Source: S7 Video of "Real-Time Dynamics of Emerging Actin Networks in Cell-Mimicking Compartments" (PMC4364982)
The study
The authors confine purified actin filaments in flow-free, cell-sized microfluidic chambers, change the solution by diffusion through a narrow connecting channel, and film how the filaments reorganise when different agents (Mg2+ ions, PEG polymers or filamin) are added or removed. There are no cells.

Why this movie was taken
It is part of a test of filament length. Rabbit skeletal muscle actin (3 µM, about one part in eleven labelled with Atto488) was kept short, about 1 µm on average, with gelsolin, a severing and capping protein; it is to be compared with long filaments. Mg2+ (50 mM) diffuses into the chamber; it can condense around the negatively charged filaments. Grey level is Atto488-actin fluorescence, brighter where there is more actin. Single panel: one circular chamber, 0.5 µm high, by epifluorescence. The file plays at 6x real time; the interval between frames is not stated. Scale bar 2 µm.

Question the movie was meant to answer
How does the arrangement of short actin filaments change, if at all, after Mg2+ enters, how quickly, and how are any structures placed relative to each other?

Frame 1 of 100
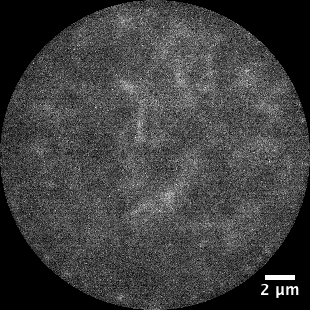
The system is a suspension of short actin filaments, sealed without cells in a disc about 20 µm across and only 0.5 µm deep. Each filament is a stiff, negatively charged polymer. Gelsolin severs filaments and caps their barbed ends, keeping them near 1 µm, far below actin's persistence length of roughly 10 µm, so they should behave as almost straight rods. At 3 µM, if nearly all the actin is polymerised, I estimate several hundred filaments here, mostly lying flat because the chamber is shallower than they are long. Like charges normally keep them apart while Brownian motion shuffles them. Mg2+ arriving by diffusion, without flow, can condense on the filaments, weaken that repulsion and let them attach side by side. The experiment asks whether such short rods bundle, how fast, and how any bundles are arranged.

For now the actin is largely dispersed: Atto488 signal fills the chamber as a dim, noisy haze with no sharp bundles. A few faint streaks, some 2–5 µm long and pointing in different directions, exceed the mean filament length. They are probably chance overlaps or unusually long filaments, though loose early association is possible; one frame cannot show whether they persist, or whether Mg2+ has already arrived.

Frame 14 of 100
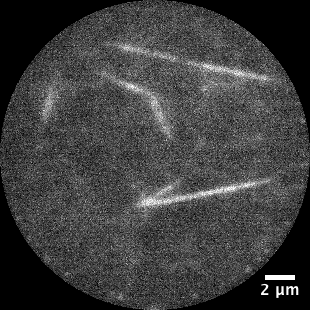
Mg²⁺ has very probably reached the actin, and the short filaments are condensing into bundles. The mottled haze evens out as sharp, brighter Atto488 lines appear, as expected if bundles recruit dispersed filaments. The central streak persists from the start as a kinked bundle, now about 7 µm long, so it was probably an early bundle rather than the chance overlap I favoured.

The long bundles are built by joining shorter ones. The lower one starts as separate pieces of a few µm, becomes a bent bundle that straightens, and then gains a neighbouring rod of about 2.5 µm that touches its inner end. The result is a straight, roughly 9 µm rod with a side arm that narrows and reopens without zipping shut. The upper bundle, now about 11 µm, first appeared as two segments at a slight angle, which then lined up. Filaments of about 1 µm can build such lengths by overlapping in a staggered way; capped barbed ends make end-to-end annealing a less likely route. Lateral attachment probably also stiffens the bundles, while the kink may mark a weak joint between two of them.

A fourth, shorter bundle of about 3 µm has sharpened near the wall. The bundles still point in different directions, with no common alignment yet.

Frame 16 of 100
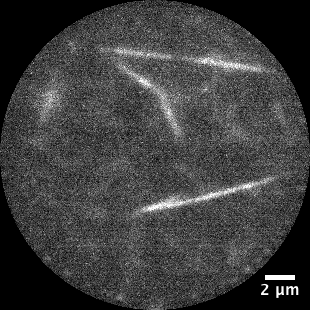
The side arm on the lower bundle is now folding onto its parent. The open fork narrows step by step until the two nearly coincide, leaving a thicker, brighter stretch near the shared end while the bundle stays about 9 µm long. This looks like zipping. Once joined at one end, the arm is held close and thermal swings bring it in, where Mg²⁺-mediated attraction can bind it sideways. My earlier remark that the arm reopens without zipping may no longer hold, but it could still spring apart.

The upper bundle tilts one way and then back as a unit, as expected for Brownian rotation, and its two segments stay joined across a dim gap, probably a thin overlap. The kinked bundle drifts until its upper tip lies within about 1 µm of the upper bundle's end. They form a narrow V but have not visibly fused, so this may be only a chance encounter. Its kink persists, suggesting a lasting weak joint or built-in bend.

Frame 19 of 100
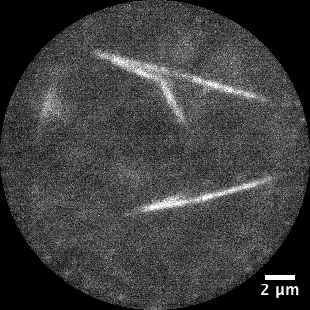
The bundles themselves are now joining. The kinked bundle's upper arm swings nearly parallel to the upper bundle while the two are still apart. They then meet side by side along about 4 µm, forming a Y. Contact is tightest at the shared outer end, where the Atto488-actin signal is bright, and a slight wedge remains toward the kink, so zipping is probably incomplete. Brownian rotation likely brought them into line, and Mg²⁺-mediated attraction, which grows with the length of side-by-side contact, would then hold them. This weakens the chance-encounter reading I raised, though one frame of contact cannot show that it lasts.

The lower arm, about 3 µm, stays out as a branch. The kink sharpens and then partly reopens, so a flexible joint now fits better than a fixed bend.

The lower bundle's side arm has not sprung open, which supports zipping there. That bundle remains separate and points in a different direction.

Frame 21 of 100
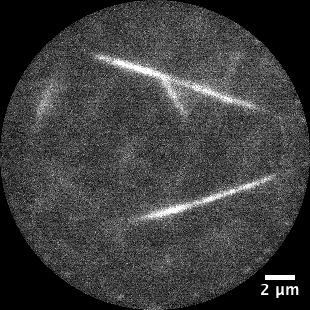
The two upper bundles have now zipped together along the stretch where they met. The wedge near the kink closes within one frame and stays closed in the next, so the shared segment is a single narrow line of about 4 µm. It is brighter in Atto488-actin than before, as expected if the same filaments are packed more tightly side by side. This supports lasting attachment over a chance encounter. The merged bundle then straightens, probably because lateral contacts favour parallel packing.

The roughly 3 µm branch has not folded in and still stands about 40° away from the bundle, so the joint may resist closing, or the arm has not yet swung near enough to be captured.

The lower bundle's side arm, still slightly splayed last time, is now packed against its parent in a compact, bright stretch, while the whole rod tilts by a few degrees. The bundle near the wall, about 3 µm long since frame 14, blurs and sharpens as it rocks, so it is an established short bundle that is still mobile rather than a newly forming one.

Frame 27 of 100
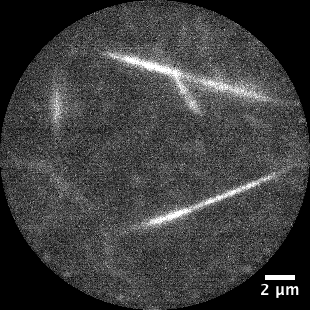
No new bundles merge and the junctions already made are holding, but actin is still leaving the haze for the bundles. The wall bundle shows this best: its length grows from about 3.4 to 4 µm and its Atto488 signal rises by about a third, although slower motion could add to the brightness. It turns by about 20° as it moves slightly inward, so it remains free.

The upper bundle stays about 12 µm long and its zipped stretch does not reopen, although the whole structure drifts by up to about 1 µm and rocks several degrees one way and then back. This is how a bound, rod-like assembly should move under Brownian forces.

The 3 µm branch turns with its parent, keeping an angle of about 40°. That favours a joint that resists closing over the freely flexible joint I suggested earlier, perhaps because overlapping filaments lock it in place. The lower bundle's side arm also remains packed, supporting lasting attachment.

Dim actin wisps shift around the lower bundle's inner end without visible capture, suggesting that unbundled or loosely associated filaments remain. The two main bundles still point in different directions.

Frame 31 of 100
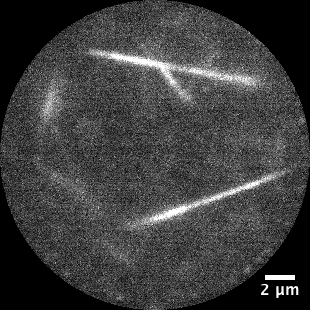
The network is still held in its branched form: no new bundles join and no junctions open. The upper assembly drifts about 1 µm toward the wall streak and rocks several degrees back and forth. The branch follows, staying roughly 40–45° from its parent. Because that angle barely varies while the whole piece turns, this strengthens the idea of a stiff joint that keeps the arm from swinging into capture range, leaving the Y kinetically trapped.

The lower bundle hardly moves, and its side arm remains packed. With its dim, tapered ends it spans about 11 µm, so my earlier 9 µm probably counted only the bright core; staggered filaments thinning toward the tips would give that taper.

The wall bundle tilts about 15° and drifts outward again, so it is still free. Dim wisps near the lower bundle's inner end and by the opposite wall change position from frame to frame without lasting capture, probably small, mobile clusters of filaments.

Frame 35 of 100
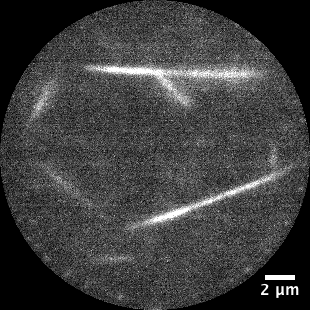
The remaining dispersed actin is still condensing into smaller bundles, and one of these has probably been captured by the lower bundle. The wisp by the opposite wall sharpens into a rod about 2 µm long whose near end meets the lower bundle close to its outer tip. It keeps this contact while its free end swings by a few tens of degrees. Attachment at one end would allow such pivoting, and it resembles the stage before the earlier side arm zipped shut, but chance overlap remains possible. My earlier "without lasting capture" may therefore no longer hold for this wisp.

Near the inner end of the lower bundle, a faint streak becomes a steadier bundle of about 5 µm. Its tip nearly touches the lower bundle, then parts without binding. A roughly 3 µm rod beyond it reorients by about 45° between frames, so it is still free.

The upper Y rotates by about 10° with its branch still near 40–45°. Most bundles now lie toward the chamber's periphery, leaving the middle relatively empty.

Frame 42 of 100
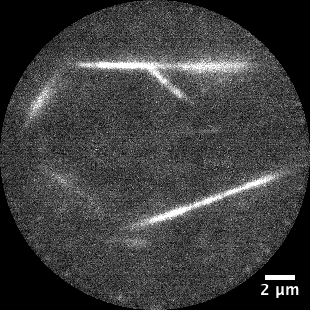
The lower bundle has now taken in the small rod near its outer tip by zipping, which supports capture over the chance overlap I left open. The roughly 2 µm rod keeps its near end on the bundle, first standing steeply, then tilting inward into a narrowing fork, and finally lying along its parent, where that stretch is brighter in Atto488-actin. This repeats the earlier side arm's path: end contact, Brownian pivoting, then probably Mg²⁺-mediated lateral binding.

The upper Y does not follow suit. Its branch stays near 40°, consistent with a locked joint. The whole assembly drifts outward, bringing its end within about 0.5 µm of the wall bundle's tip, but the two are not clearly joined.

The short rod beyond the lower bundle's inner end moves to within about 1 µm of it, still unbound. In the emptier middle, a faint streak appears steep, then oblique, then nearly parallel to the upper bundle, probably one thin bundle tumbling freely.

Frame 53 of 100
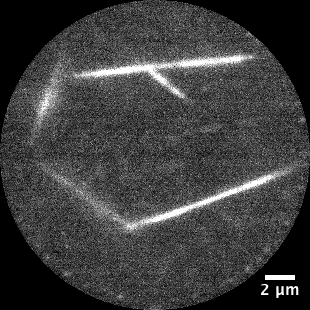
The lower bundle has gained a new arm by joining at its inner tip. The short free rod beyond that tip touches it end-on, then pivots from pointing obliquely away to nearly perpendicular while keeping contact. It then disappears as a separate rod just as the gap to the neighbouring 5 µm streak closes. That streak becomes a clearer, roughly 7 µm arm with more Atto488-actin, meeting the lower bundle at about 125°. The rod probably zipped onto the streak and bridged the two, though zipping onto the lower bundle is also possible. The V then persists, which favours attachment over the near-miss noted earlier.

The upper Y still rocks by several degrees with its branch at about 40–45°, so its joint remains stiff. The wall bundle turns about 15° and has lengthened from about 5 to 6.5 µm including its dim tips, without any visible merger. It probably grows by adding single filaments or pieces too small or fast to resolve, although better focus or slower motion could contribute. It lies close to both neighbours but is not clearly joined. The bundles now lie almost end to end around the chamber's periphery, perhaps because confinement limits where long rods fit. Only faint, mobile streaks remain in the middle.

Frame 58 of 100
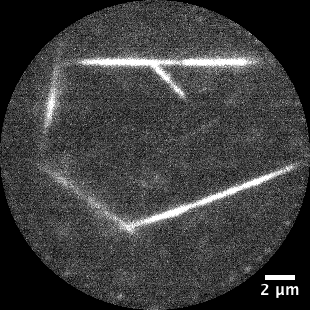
The system is now mostly rearranging the bundles it has already made, with no clear new zipping. The V holds its angle of about 120–125° and barely moves, and actin signal at its vertex stays continuous, which strengthens lasting attachment there. Its long arm reaches the wall, so confinement and drag probably both limit its motion.

The upper Y tilts a few degrees one way, then swings back by about 10° as a unit. Its branch keeps to roughly 45°, again consistent with a stiff joint.

The wall bundle turns by about 20° in the opposite sense before partly tilting back. Its upper tip approaches the Y's end, and dim actin nearly spans the gap; its lower tip also fades toward the V's arm. Because the wall bundle and Y rotate independently, any link must be hinge-like, and near contact without binding remains possible. Tip-to-tip encounters offer little side-by-side contact for Mg²⁺ to stabilise. In the middle, faint streaks keep moving without visible capture.

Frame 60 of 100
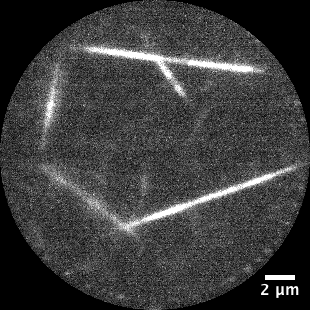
The upper Y is rotating as one rigid piece, and it has swung away from the wall bundle, so the two are probably not bound to each other. The Y tilts by about 7° over two frames, and its end moves from about 0.5 µm to roughly 1.5 µm from the wall bundle's tip. The wall bundle hardly moves in response, and the dim actin that nearly spanned the gap is no longer continuous. This weakens the hinge-like link I considered and favours a near miss. The branch turns with its parent at about 45°, so its joint remains locked.

The V keeps its roughly 125° angle and its vertex, another sign that junctions already made are stable.

Thin bundles are still tumbling in the middle: the faint streak below the branch turns by about 30°. Near the lower bundle, diffuse actin resolves into a rod about 2 µm long pointing toward it. This rod may be a candidate for capture, but lasting contact is not shown.

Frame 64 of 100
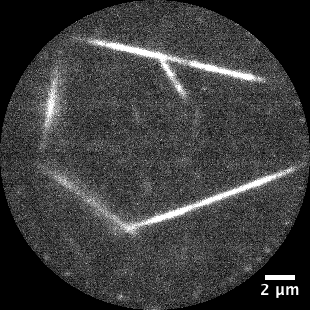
The assembly stays in its branched state: thermal motion rocks the larger bundles, and no new bundle is captured. The upper Y swings by about 3°, swings back, then tilts about 6° further, while the wall bundle rights itself slightly and leans back without following. Their tips stay roughly 1.5 µm apart, which supports the near miss. The branch remains within a few degrees of 45° to its parent, so its joint may flex a little but does not zip. The V keeps its vertex and its angle.

The capture candidate near the lower bundle has not bound: the 2 µm rod tilts, then fades to a diffuse patch, probably by moving or turning quickly.

The thin streak below the branch stays near the branch tip while pivoting one way and back, and at one point nearly continues the branch's line. It could be loosely held by one end, but a small gap is often visible, so slow diffusion nearby is equally possible. Otherwise, few free bundles remain nearby to collide, which probably slows further merging.

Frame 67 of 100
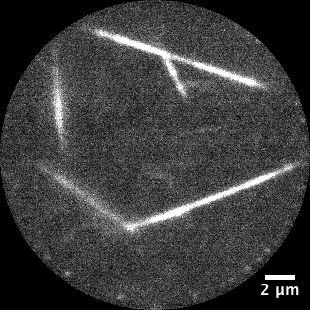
The large assemblies are still diffusing as intact units. Between two frames the upper Y tilts by about 7°, with its branch again about 45° from its parent, so the joint stays locked. The wall bundle turns steadily by roughly 14°, its lower tip swinging about 1.1 µm inward, away from the outer end of the V's arm. The V keeps its roughly 125° angle and does not follow, so the wall bundle is probably bound to neither neighbour.

The thin streak below the branch turns from steep to nearly perpendicular to that and drifts to about 2 µm from the branch tip, so the one-end tether I considered now looks unlikely; it is probably a free bundle.

The lower bundle may be taking in a little more actin: a faint wisp reaches its flank, then that stretch looks slightly thicker. Lateral capture would explain this, but chance overlap is possible. Another faint streak now lies between the Y's branch and parent, not visibly bound.

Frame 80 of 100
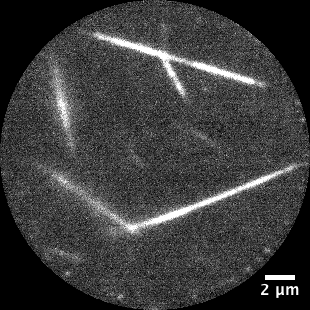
Merging of the bundle system has nearly stalled: junctions hold, and the one likely new attachment is small. A faint thin bundle, about 1–1.5 µm long, now stands on the far side of the Y's joint from the branch. It is visible in most frames from about 71 on, with its base at the joint while its free end swings by a few tens of degrees. That is how a rod held by one end should move, so it is probably attached, though its signal is close to the haze.

The upper Y rocks by about 5° and returns while its branch stays near 45°, and the V keeps its angle. The wall bundle tilts back and forth independently by about 7–10°, still apparently unbound.

The remaining small bundles tumble much faster. Two thin rods in the middle and a roughly 2 µm rod outside the V turn by tens of degrees between views. Rotational diffusion of rods falls steeply with length, so thermal motion alone can explain this contrast. The outer rod drifts between the V's vertex and the wall without binding, so proximity alone does not guarantee attachment; Mg²⁺ attraction probably needs close, nearly parallel contact.

The thickening I read as possible capture on the lower bundle's flank has gone, leaving brief overlap or tight packing equally possible. The streak inside the Y's fork has also vanished.

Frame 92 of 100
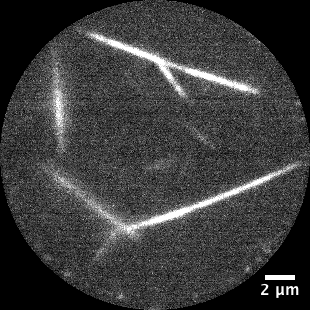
The V has probably captured another small bundle. The roughly 2 µm rod outside it first tumbles through large angles near the wall. Its inner end then reaches the V close to the vertex, and the rod swings by about 35° between the last two views while that end stays near the vertex. This matches the end contact and pivoting that preceded earlier zipping: Mg²⁺-mediated attraction probably holds one end while thermal motion swings the other. Two views cannot prove lasting attachment. The V itself keeps its angle.

The joint of the upper Y has changed state. Its branch held near 44–45° until frame 88, then narrowed to about 36° from its parent within one frame and stays there as the Y rocks by several degrees. A single step that holds suggests a rearrangement inside the joint rather than free flexing, though zipping has not begun. The faint bundle on the far side of the joint is last seen at about the same moment; it may have been absorbed or lost, and whether that caused the step is a guess.

The thin streak beyond the branch pivots but stays nearby, often pointing back toward the branch tip, so I may have dismissed a tether too soon. The other thin rod in the middle keeps tumbling unbound.

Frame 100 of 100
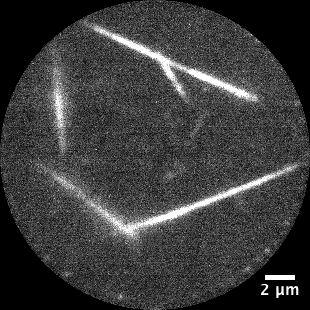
The V has probably finished taking in the outer rod, but not by steady contact. The rod keeps swinging, and in one view (frame 94) its inner end lies about 2 µm clear of the V before it returns to the vertex. It then folds close to the V's dimmer arm, swings out once more, and disappears. At that moment the arm gains about a quarter in Atto488-actin beside the vertex, while its far part does not change, as expected if the rod zipped on there. A faint stub below the vertex leaves a rod turned downward as an alternative.

The upper Y tilts one way and then back by about 10°, while its branch holds at about 36°, so the narrower angle is a new stable state that still does not zip. The thin streak turns through about 90° and no longer points to the branch tip, weakening the tether I revived. The wall bundle remains unjoined.

So these short filaments do form long bundles, but the bundles end as a Y, a V and a separate rod around a sparse middle, without common alignment. Large pieces that rotate slowly and few mobile partners probably stall further merging.

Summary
Short, gelsolin-capped actin filaments, dispersed and probably kept apart by like charge at first, condense into bundles once Mg²⁺ has very probably arrived. The frame interval is not stated, so times are in frames. At frame 1, Atto488-actin is mostly haze with a few faint streaks. By frame 14, short pieces have joined into bundles of about 7–11 µm, many times the filament length, so filaments probably overlap in a staggered way; a 3 µm bundle lies near the wall. Bundles then merge: a side arm folds onto the lower bundle (14–21), and two upper bundles zip over about 4 µm into a Y (16–21). The lower bundle takes in a small rod (35–42) and joins a streak at its inner tip to form a V (42–53). Meanwhile the bundles go on brightening as the haze fades, until about frame 64. Later change is mostly Brownian rocking, plus a faint bundle probably held at the Y's joint (71–89), a step in the branch's angle (88–89) and one probable capture at the V's vertex (90–100). The main junctions hold, while large pieces turn slowly and few mobile partners remain, which probably stalls coarsening.

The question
Partly answered. Short filaments do change arrangement: dispersed actin (frame 1) becomes long, discrete bundles. The layout appears early, with the main bundles by frame 14 and the Y by frame 21, but condensation takes longer: bundled signal has made only about two fifths of its total rise by frame 21, about four fifths by frame 53, and little after frame 64. The brightest bundles saturate, so the early share is if anything smaller. The bundles do not share one direction. By frames 64 and 100, a Y, a V and a separate wall bundle lie roughly end to end near the periphery around a sparse middle; they are not a single connected network. In the study's movie of network formation under the same Mg²⁺ (S1), bundles instead join into one web spanning the chamber, so filament length probably decides how connected the result is. Elapsed time and delay after Mg²⁺ entry cannot be given, because the frame interval and arrival time are unknown. This is one chamber.

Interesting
1. Zipping follows a repeated path: end contact, pivoting, then side-by-side packing (14–21, 35–42, probably 90–100, where contact was lost once on the way). Zippering is known for anchored actin filaments in 50 mM Mg²⁺ [PMC4556452]; here free pieces do it. Brownian search may limit merging. Fairly sure of the sequence, less of the cause. Test: fast two-colour imaging of pre-labelled bundles, varying viscosity and Mg²⁺.

2. The Y's branch never zips. It stays within several degrees of 38–46° until frame 88, then steps to about 36° and holds; its parent is dim just beyond the junction (42, 64). The joint may be a thin filament overlap with more than one stable state. The step coincides with the loss of the faint bundle on the joint's far side, but a causal link is a guess. Test: electron microscopy of junctions, or pushing the branch closed with optical tweezers.

3. The wall bundle lengthens from about 2.5 to 6.5 µm (10–53) and brightens until about frame 67 without a visible merger, then stays the same. It probably collects filaments too small or fast to see, and stops as they run out, although slower motion or better focus could make it look larger. Sure of the change, moderately sure of the cause. Test: confocal intensity measurements with sparsely labelled single filaments.

